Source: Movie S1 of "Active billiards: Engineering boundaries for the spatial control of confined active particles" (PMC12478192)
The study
The authors model how self-propelled particles distribute inside containers of different shapes, and test the model with the flagellated, light-sensitive, single-celled alga Euglena gracilis. Patterns of light and darkness are projected onto the swimming cells, and the cells' positions and paths are recorded.

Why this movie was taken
It introduces the light projection system. Cells (about 50 µm long, 10 µm wide) swim in a 100 µm thick chamber between two coverglasses. A binary (on/off) checkerboard of blue light (470 nm; 0.4 µW/mm² is the intensity given for the experiments) is projected onto them. Imaging is dark field, so cells appear bright on black; there is no fluorescent marker. The paper's methods give red light for imaging, and the blue pattern is not overlaid on the frames. Single panel; strain not stated. Playback is 2x real speed; no clock or scale bar is printed, and the moment the pattern is switched on is not stated.

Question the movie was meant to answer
How do swimming Euglena cells respond, in movement and position, to a projected pattern of light and dark squares?

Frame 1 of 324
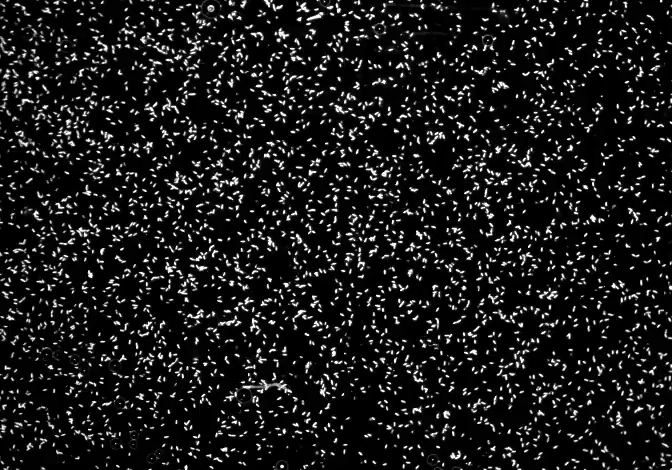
Each bright rod is one *Euglena gracilis* cell, seen by the light its body scatters, in a chamber only about two body lengths deep, so swimming is nearly two-dimensional. From other work, a single emergent flagellum at the front propels the cell while it rolls along a helical path, and photoreceptors near its base, shaded periodically by the eyespot as the cell rolls, can switch it from a swimming to a turning beat. Which change triggers the turn depends on brightness: in strong light a sudden rise (step-up, through the blue-light cyclase PAC), in dim light a sudden fall (step-down) [PMC11588070, PMC8911436]. The blue light here is dim, roughly 1.6 µmol photons/m²/s, so either sign is possible; red imaging light should barely excite flavin receptors.

The checkerboard therefore tests whether local turning, or a change in speed, by individual cells can sort a whole population between light and dark squares.

For now the population looks unsorted: thousands of cells lie across the whole field, pointing in many directions, with small chance-like clumps and gaps, somewhat denser toward one side, but no checkerboard. Most bodies are elongated, as in swimming cells, rather than rounded up. Either the blue pattern is not yet on or the cells have had too little time to redistribute; one still frame cannot show their motion.

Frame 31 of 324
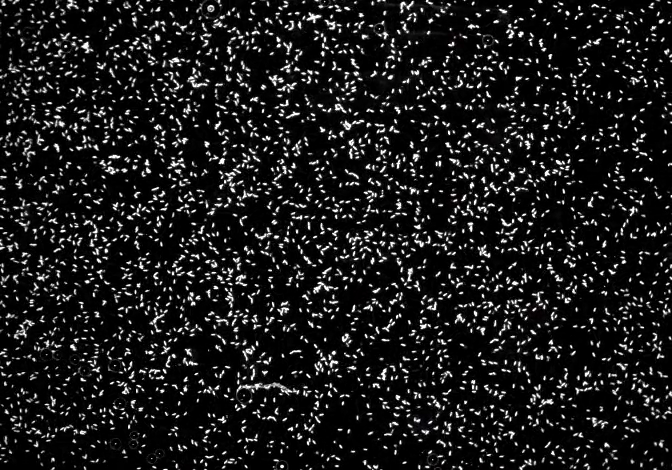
The cells have begun to respond to light, in speed before position. At about frame 5, cells in alternate squares slow by about 15% within a few frames, while cells in the squares between keep their speed of about a tenth of a body length per frame. The slowed squares form a checkerboard across the field, so the blue pattern most likely came on then, and the slowed cells are probably those newly lit. They slow without turning more sharply, and by frame 31 have recovered about two thirds of the loss, which suggests adaptation to the new light level.

Sorting lags behind. Both sets of squares hold equal shares of the cells until about frame 26; by frame 31 the set that slowed holds about 7% more, too little to see by eye among the shifting clumps and gaps. Bodies stay elongated and point in many directions, giving no sign of mass rounding up or of a shared heading, as would be expected if all cells were steering toward or away from one light source.

One loose cluster left of centre persists while the cells around it change; that is probably chance crowding.

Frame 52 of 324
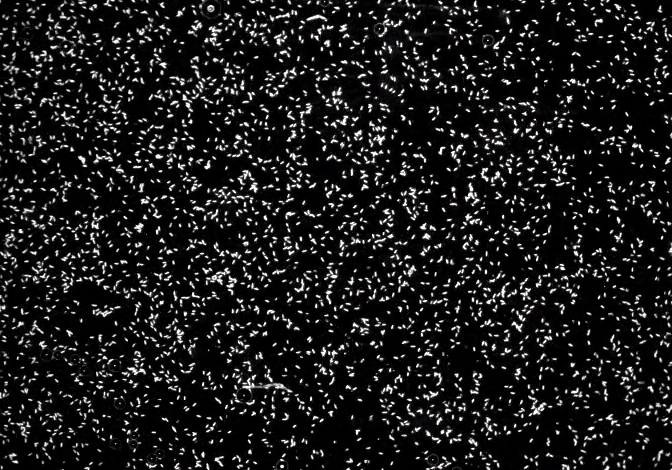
The population has begun to sort: cells are gathering in the squares where they slowed, which by now hold about a third more cells than the squares between. The eye sees only parts of this. A sparse patch opens toward the lower left and lasts over the second half of the interval, with a few cells left inside it; another gap widens right of centre, beside a more crowded group, while the thin area at the lower centre remains.

The cause is probably turning at the light borders. Sharp turns become more frequent close to the borders than inside the squares, and by the end about twice as many tracked cells cross into the filling squares as out of them. In the study's other movies, where the light is overlaid, the same species stays inside lit shapes, and in other work it gathers in the brighter region when light is dim [PMC5199022]. The filling squares are therefore probably the lit ones, with cells turning back when they swim into the dark (step-down). The earlier slowing is too small to be the main cause. Bodies remain elongated and headings mixed, so neither mass rounding up nor one shared direction of phototaxis explains the gaps.

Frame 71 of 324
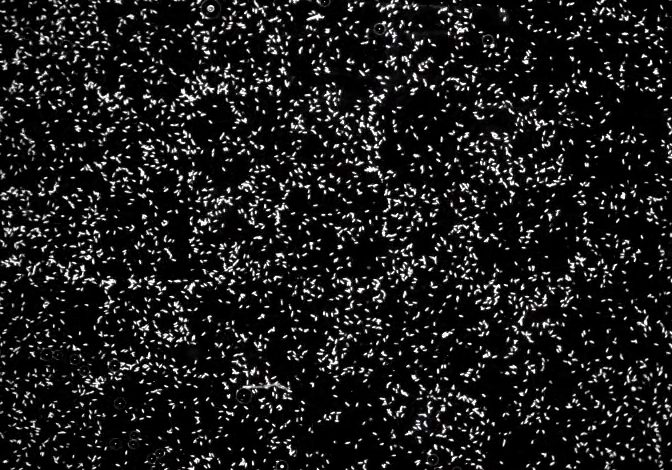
The population is now sorting into squares, which supports the reading that the first gaps were light-driven. Crowded and sparse patches alternate in both directions, most clearly through the centre, each roughly 17 body lengths wide, and the crowded ones hold nearly twice as many cells. The gap right of centre has grown into one of the sparse squares. Contrast is still partial, with many cells left in sparse areas.

Over the second half of the interval the borders straighten, and cells line up as narrow bands along several of them, notably on the crowded side of the border beside that gap. A speed difference alone would fill a square fairly evenly, and cells now swim at almost the same speed in both sets, so these edge bands favour arrivals from next door together with turning at the border. Among crossings that could be followed, most cells that swim out of a crowded square turn back within a body length, whereas nearly all that swim in go on. Cells in the light probably meet darkness and turn by the step-down response, while entry from the dark hardly affects them.

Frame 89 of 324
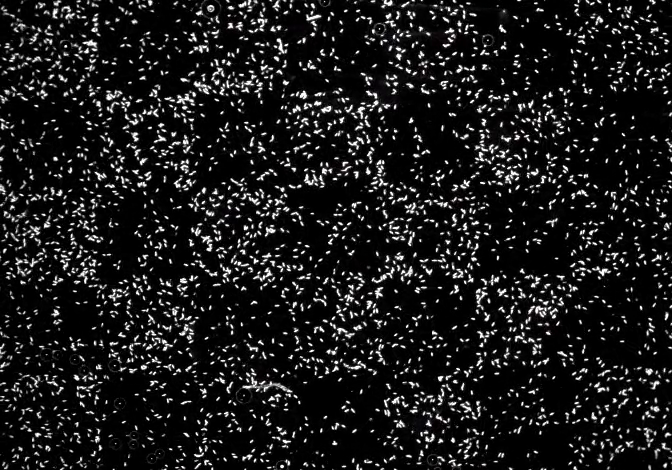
The population has now sorted into a checkerboard across nearly the whole field, with crowded and sparse squares meeting at fairly straight borders. Sparse squares lose cells first along their margins: clear strips open just outside several crowded squares, notably below the central one, while stragglers remain mid-square. This is what one-way borders would produce, with cells near an edge crossing from dark into light freely and those heading from light into dark turning back.

Crowded squares change the other way. Just left of centre, cells first outline a square as a loose ring, then spread through its interior as the ring fades, probably because newly entered cells, and cells that turn at the border, swim on inside. Bodies stay elongated with mixed headings, so these are retained swimmers, not immobilised cells.

Speed adds little: cells in the two sets now swim equally fast to within a few percent, so turning at the borders remains the best explanation. That crowded squares are the lit ones is still inferred, from the brief slowing there and from dim-light behaviour in other work.

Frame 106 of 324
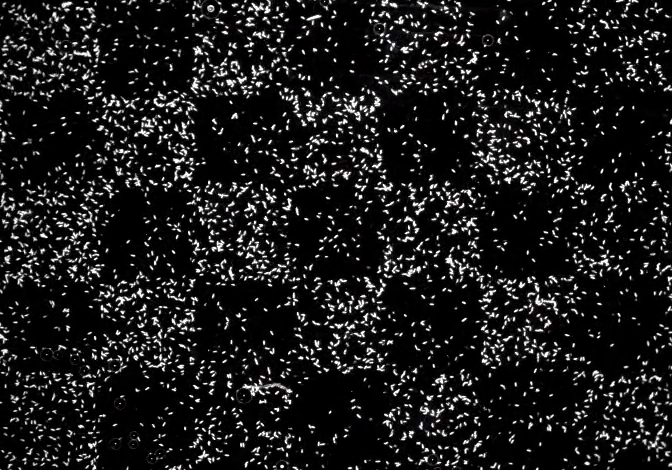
The population keeps sorting, mainly because the sparse squares go on losing cells: their interiors lose about 30% over this interval, and the crowded squares have sharper outlines. The change is gradual, as expected if each cell leaves only when its own path reaches a border, and few are replaced.

The remaining cells sit mostly mid-square, inside cleared margins, as in the sparse square at the centre. Such a remnant fits loss across the edges, because central cells have farthest to swim. They are not delayed by circling or slowing: cells inside the sparse squares swim almost straight, at the same speed as cells in the crowded squares, whose paths bend more. In other work, strong blue light makes *Euglena* spin on the spot [PMC5325543], at an intensity several hundred times higher; nothing like that holds these cells.

Cells still line some crowded-square edges while others fill the interiors, so turning at the border followed by return inward remains likely. Crowded squares meet at their corners, where cells could pass between them with little exposure to the dark.

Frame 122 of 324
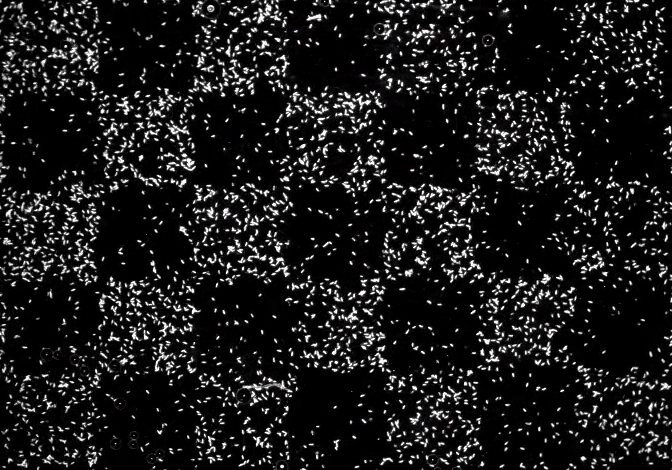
The sparse squares are still slowly losing cells, and the central remnant is now breaking up. Its tight mid-square group at the start has become a thin, spread-out scatter, as expected when cells on long, nearly straight paths reach the borders one after another; cells in the sparse squares already swam straight before this, so no recovery from a light shock is needed. Emptying is uneven: some squares in the lowest row still hold scattered cells, so late leavers or occasional entrants probably remain.

Inside the crowded squares, edge enrichment persists in places although it has largely evened out on average. The square just above the central sparse one keeps a dense band along its upper border throughout, even as individual cells rearrange, and the one two squares to its left now has a partly hollow interior. Other crowded squares are filled more evenly. Cells therefore seem to linger at a border after turning, then recross the interior, with the balance differing between squares.

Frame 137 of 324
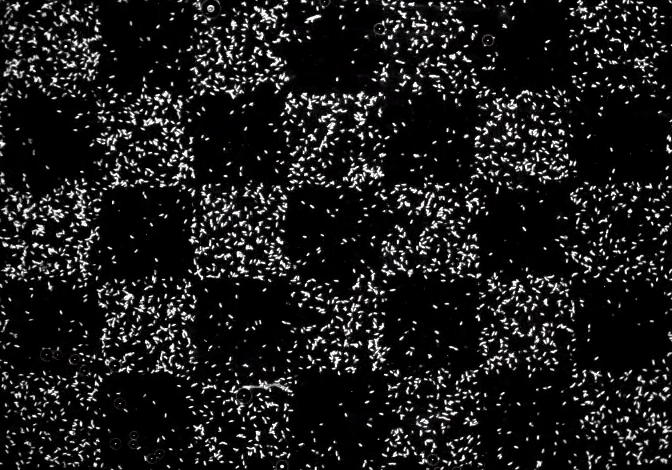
The crowded squares are now gaining precision more than numbers, as cells at their edges are held closer to the light boundary. Just left of centre, a small group protruding beyond the square's left border is gone by the later part of the interval, leaving a nearly straight edge, sharp to about one body length. Tracked cells elsewhere show how: those that leave a crowded square go typically about half a body length beyond the border, then turn and come back within about 15 frames. Such an overshoot probably covers the time a fall in light needs to alter the flagellar beat.

Inside that square, cells are now spread fairly evenly, with only a thin file along parts of the edge, and the partly hollow square diagonally above and to its left has largely filled in. This supports recrossing of the interior after border turns. The square above centre still keeps a gap near its lower edge, so mixing remains uneven.

The central sparse square still holds a thin scatter, but goes on losing cells, and sparse squares as a group lose more than a quarter of theirs, so exits still exceed entries.

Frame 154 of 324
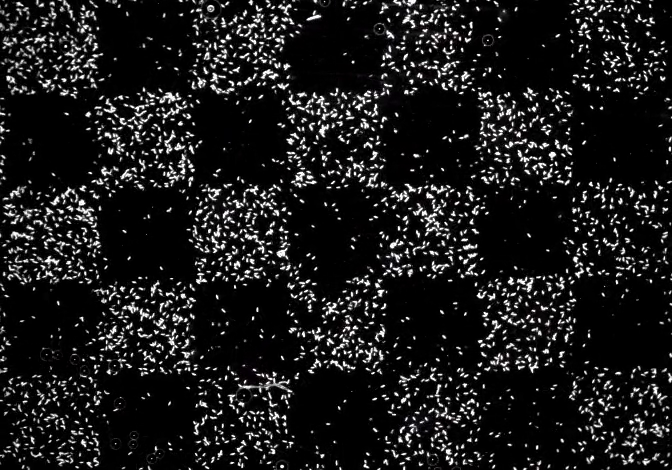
The sparse squares are still losing cells. The central one loses about two fifths of its remaining cells, and the sparse squares to its left and diagonally above-left are down to a handful. The loss continues without visible mass crossing, consistent with late leavers reaching borders one by one and staying once they enter the presumed light.

Inside the crowded squares, swimming is slowly reducing earlier unevenness. In the square above centre the upper-border band loosens and spreads a little way inward, although its upper part stays densest and the middle is still thin. That fits cells lingering at an edge, then swimming back inward.

The square below centre is an exception: an empty notch opens inward from its upper border, with cells crowded along the notch's left flank. Probably this is a local fluctuation or slow refilling, since retention at a border does not by itself guarantee even mixing. A flaw in the projected pattern there cannot be ruled out.

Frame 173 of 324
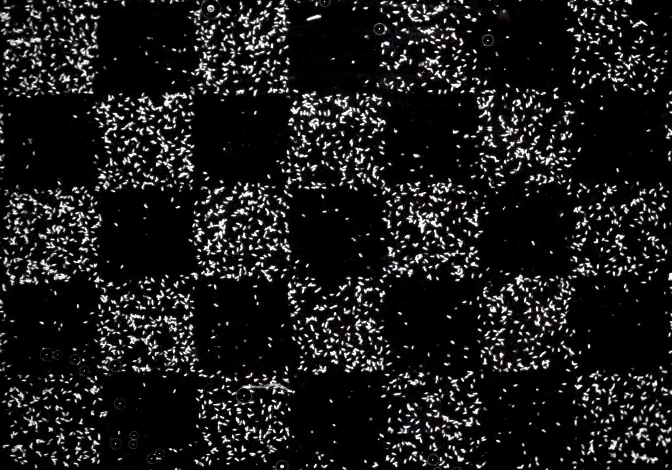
Swimming has begun to refill the notch in the crowded square below centre. The wedge first persists and even deepens past the middle of the interval, then cells spread into it until the square's upper edge lies nearly in line with its neighbours', although the place still holds only about two thirds of the square's average density. This supports slow refilling and argues against the flaw in the projected pattern I had left open: the light border was probably intact, and cells simply had not yet reached that part of the presumed light.

Crowding inside squares is also mostly temporary. A knot of cells at the lower-left corner of the square above centre breaks up early, and cells then form a thin file along its lower border. That fits arrival, turning and brief lingering at the light edge. A denser clump in the square right of centre lasts longer, loosening only slowly, so mixing is not equally fast everywhere.

The central sparse square has lost about half of its remaining cells, while several others change little. The main sorting is probably nearly complete, with redistribution inside crowded squares now the larger change.

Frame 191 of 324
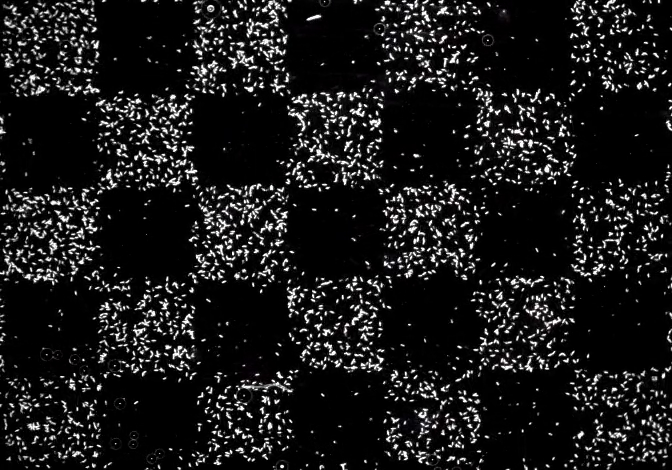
The pattern is now close to a dynamic steady state: cells keep swimming and rearranging inside the crowded squares, while the checkerboard itself hardly changes. The long-lived clump right of centre spreads out gradually until that square is nearly even, so those cells were delayed, not stuck to one another or to the glass. Cells in the square above centre also move out of its dense upper part and fill some of its patchy lower part.

New unevenness appears as the old fades. In the same square, cells line up along the left border late in the interval with a thin zone behind them, and a cluster forms in the square diagonally below the one right of centre. Such turnover fits independent swimmers that turn at the dark edge of the presumed light, linger, then recross the lit interior.

The central sparse square loses a few more cells, so emptying continues slowly. Such sparse squares now hold late leavers and occasional entrants, together with a number of cells that do not move at all.

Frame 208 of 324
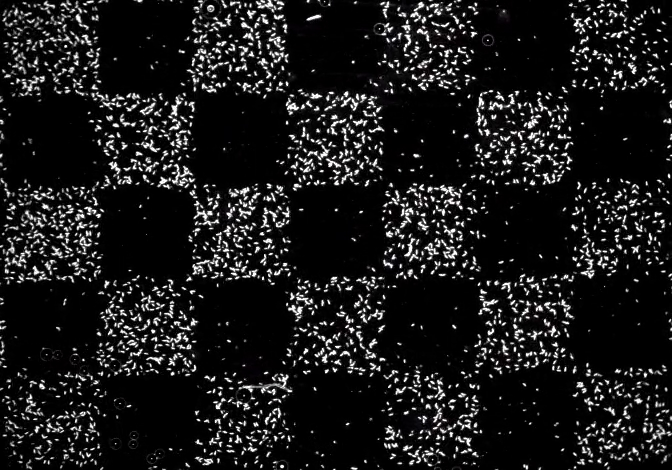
The checkerboard is holding at a near-steady state, sustained by swimmers that keep rearranging within stable borders. In the square above centre, the file of cells along the left border disperses and the thin zone behind it fills. The cluster diagonally below the square right of centre has spread out too. Meanwhile the square left of centre develops a thinner patch toward its upper left. Crowding and gaps thus come and go, as expected if cells turn at the dark edge, linger and swim back inward.

The sparse squares look different. Several cells in the central one, and a pair in the square diagonally below-left of it, stay almost exactly in place while crowded squares reshuffle. Most such cells have held the same spots since the first frame, before the pattern acted, and similar immobile cells sit in the crowded squares. They are therefore probably non-swimming or attached to the glass, not stopped or set spinning by the light, and cannot reach a border. They form a residue that further time may not clear.

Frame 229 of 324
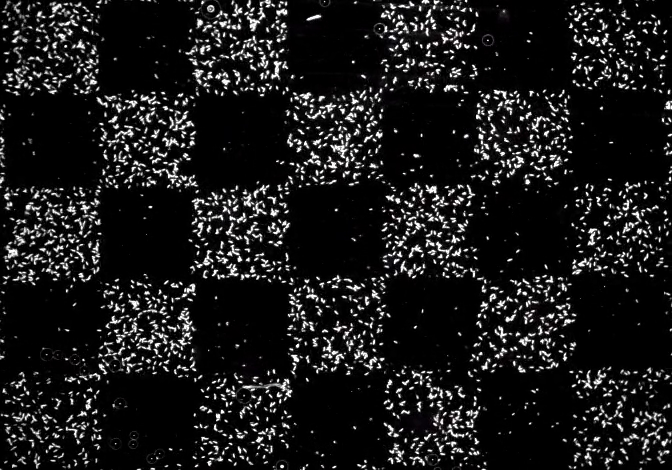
The checkerboard is still at a near-steady state, with swimming smoothing density inside the crowded squares. In the square left of centre, cells soon fill the thin patch at the upper left and stay fairly evenly spread. Gaps in the crowded square diagonally above-left of it also close.

Mixing is not uniform. The square below centre keeps a thin interior with more cells toward its sides, while late in the interval a clump gathers inside the lower half of the square above centre, well away from its borders. Border turning need not explain every clump; chance encounters of swimming paths probably make some. Averaged over squares, density is now flat from about half a body length inside the border to mid-square. Without a lasting dense rim, these light borders seem to reorient cells back inward rather than hold them, unlike solid walls, along which self-propelled cells often accumulate in other work.

The pair below-left of the central sparse square and several cells elsewhere in sparse squares still hold their places, as expected of non-swimming or attached cells.

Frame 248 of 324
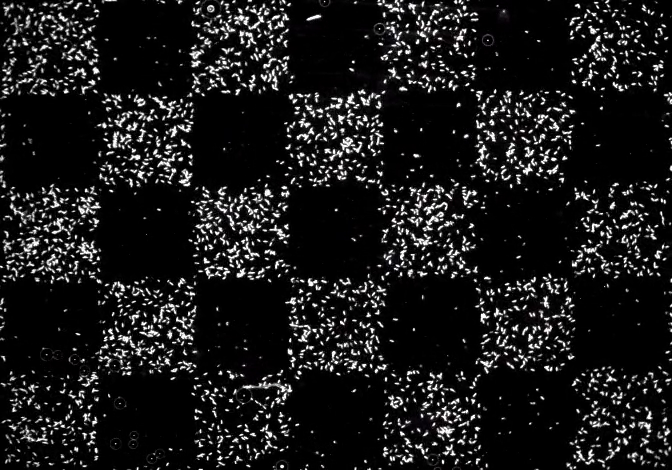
The checkerboard remains at a near-steady state, with swimming continually making and erasing unevenness inside the crowded squares. The square below centre still has a thinner middle than its surroundings, although cells rearrange around it. In the square diagonally above-right of the one right of centre, they briefly form a loose ring, then spread inward. In the lowest row, the square two below the one right of centre goes from a hollow middle to a mid-square clump, and the clump above centre tightens into a compact knot. Such interior crowding again points to crossing paths or brief cell contacts, in addition to border turning.

In the sparse squares, most remaining cells stay put, but the square left of the central one holds two kinds: one cell creeps steadily by about a body length while its neighbour does not move. The stationary cell is probably attached or inactive. The creeping one, far slower than the typical swimmer, is probably swimming feebly; slow cells in other sparse squares creep in many different directions, which a shared flow would not produce.

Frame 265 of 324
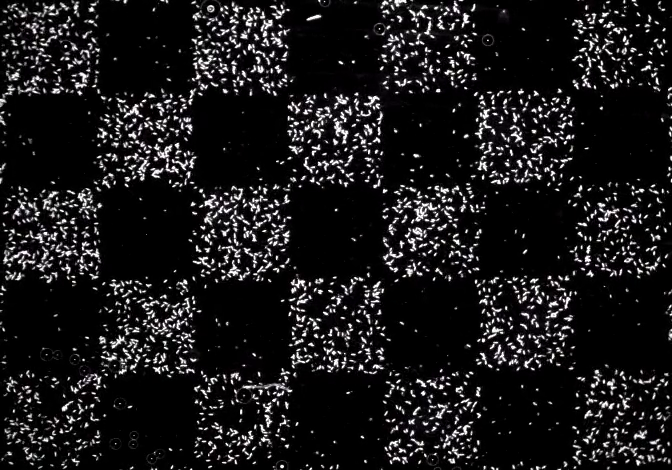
The checkerboard remains at a near-steady state: the cells keep mixing inside stable borders, but crowding is not erased equally fast everywhere. The mid-square clump in the lowest row, two squares below the one right of centre, disperses until cells there are fairly even. The knot above centre loosens, though cells crowd again nearer that square's upper border.

In the square right of centre, cells stay crowded in the upper middle throughout, briefly arranged like a loose ring, while a notch opens at its right border and is still nearly empty at the end. This square held a slow-clearing clump before. Chance path crossings, cell contacts or slightly uneven light could delay cells there; these frames cannot choose.

The pair in the central sparse square again stays put, while a cell in the sparse square diagonally below-right creeps steadily by about a body length. Field-wide drift would have moved all of them, so weak swimming is more likely, though local flow is possible.

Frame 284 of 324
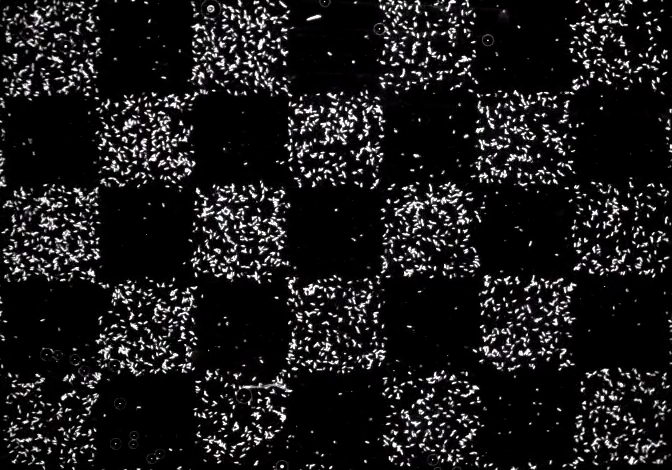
The checkerboard stays at its near-steady state, so swimming now changes the arrangement of cells within squares far more than the number between them. The crowd in the upper middle of the square above centre tightens into a knot early, then loosens across the upper half. In the square right of centre the crowd also spreads out, though its upper part stays denser. Cells there are probably delayed by crossing paths or contacts rather than stuck.

In the lowest row, two squares below the one left of centre, cells clear the lower-right corner later in the interval and line a curved edge inside it. Cells turning back from the dark on two adjoining sides could briefly empty a corner, but chance or uneven illumination could too; refilling would argue for a passing fluctuation.

In the sparse squares, the central pair still holds its place, while a cell just right of the square right of centre shifts by about a body length, again suggesting feeble swimming alongside attached or inactive cells.

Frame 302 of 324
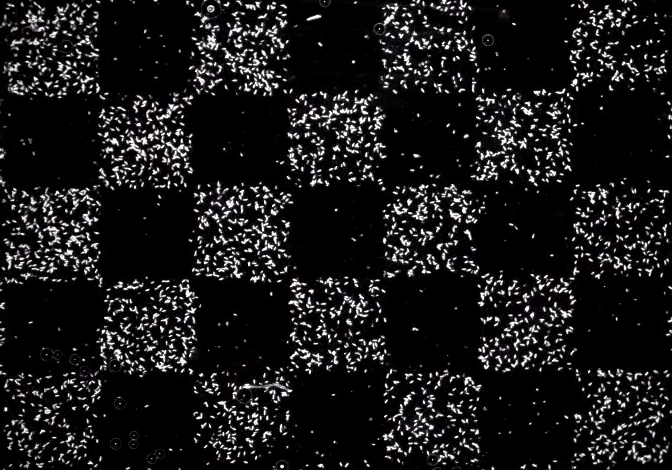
The checkerboard stays at its near-steady state, but the emptied corner in the lowest row has not refilled. The curved edge cells had formed inside it breaks up into a more even scatter, yet few cells enter the corner itself. It may be a slow fluctuation, since a swimmer needs tens of frames to cross a corner and turns on the way, or the light may be weaker there; cells did occupy it earlier.

In the square right of centre, the crowd that had persisted in the upper part thins out until it is little denser than the rest, which weakens the idea that uneven light was holding cells there. The square above centre, in contrast, keeps its upper crowding throughout. Meanwhile, cells gather mid-square in the crowded square diagonally above-left of the one left of centre. Such crowds away from borders again look like chance path crossings or brief contacts among motile cells.

In the sparse squares, the central pair still holds its place, while one cell just right of the square right of centre heads toward that square by one to two body lengths, so at least one resident of a sparse square is still motile.

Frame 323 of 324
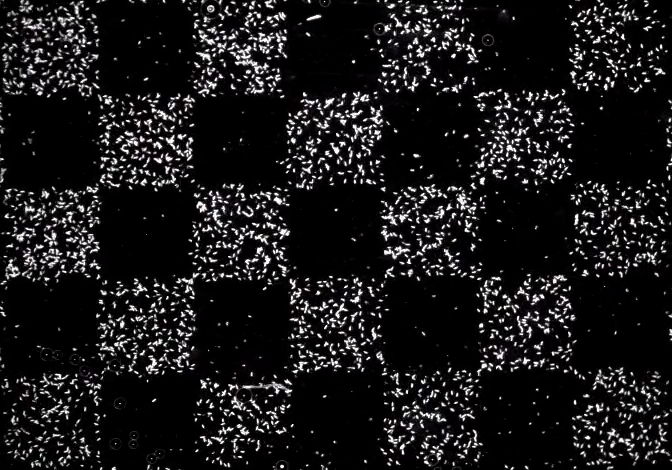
The checkerboard stays at its near-steady state to the end of the movie, with cells still reshuffling inside the crowded squares. The mid-square crowd diagonally above-left of the square left of centre spreads out, again arguing for temporary delay rather than sticking. In the square left of centre, fairly even at first, cells open a small gap in the lower right late in the interval. It lies inside the border, so chance path crossings explain it better than turning at the edge.

In the sparse square diagonally below-left of the central one, one cell swims steadily away by about three body lengths, close to the usual speed, from a pair that holds its place, so an ordinary swimmer and immobile cells coexist there.

Overall, the swimmers sort and stay sorted without stopping or sharing a heading. Turning where light falls away, probably through a flavin photosensor acting on the flagellum, best explains this: tracked turns are concentrated within a body length of the borders, and nearly all followed cells that step out come back. The signalling, and the identity of the crowded squares as the lit ones, remain inferred.

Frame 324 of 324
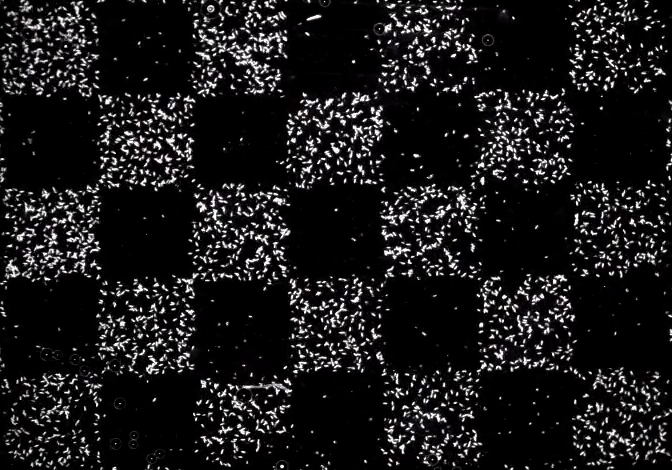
The checkerboard does not visibly change over this last single-frame step. The same clusters, gaps and stragglers can be recognised in both frames, and cells in the crowded squares shift by no more than a fraction of a body length. That is expected, because the typical swimmer here covers only about a tenth of a body length per frame: one frame is too short for a cell to cross a square or complete a turn at a border. The apparent stillness therefore does not mean that the cells have stopped.

The movie ends with motile cells held mainly in one set of squares, probably the lit ones, and a sparse residue in the other, with no sign that the sorting is relaxing. Whether the cells would mix again once the light pattern is removed is not tested here.

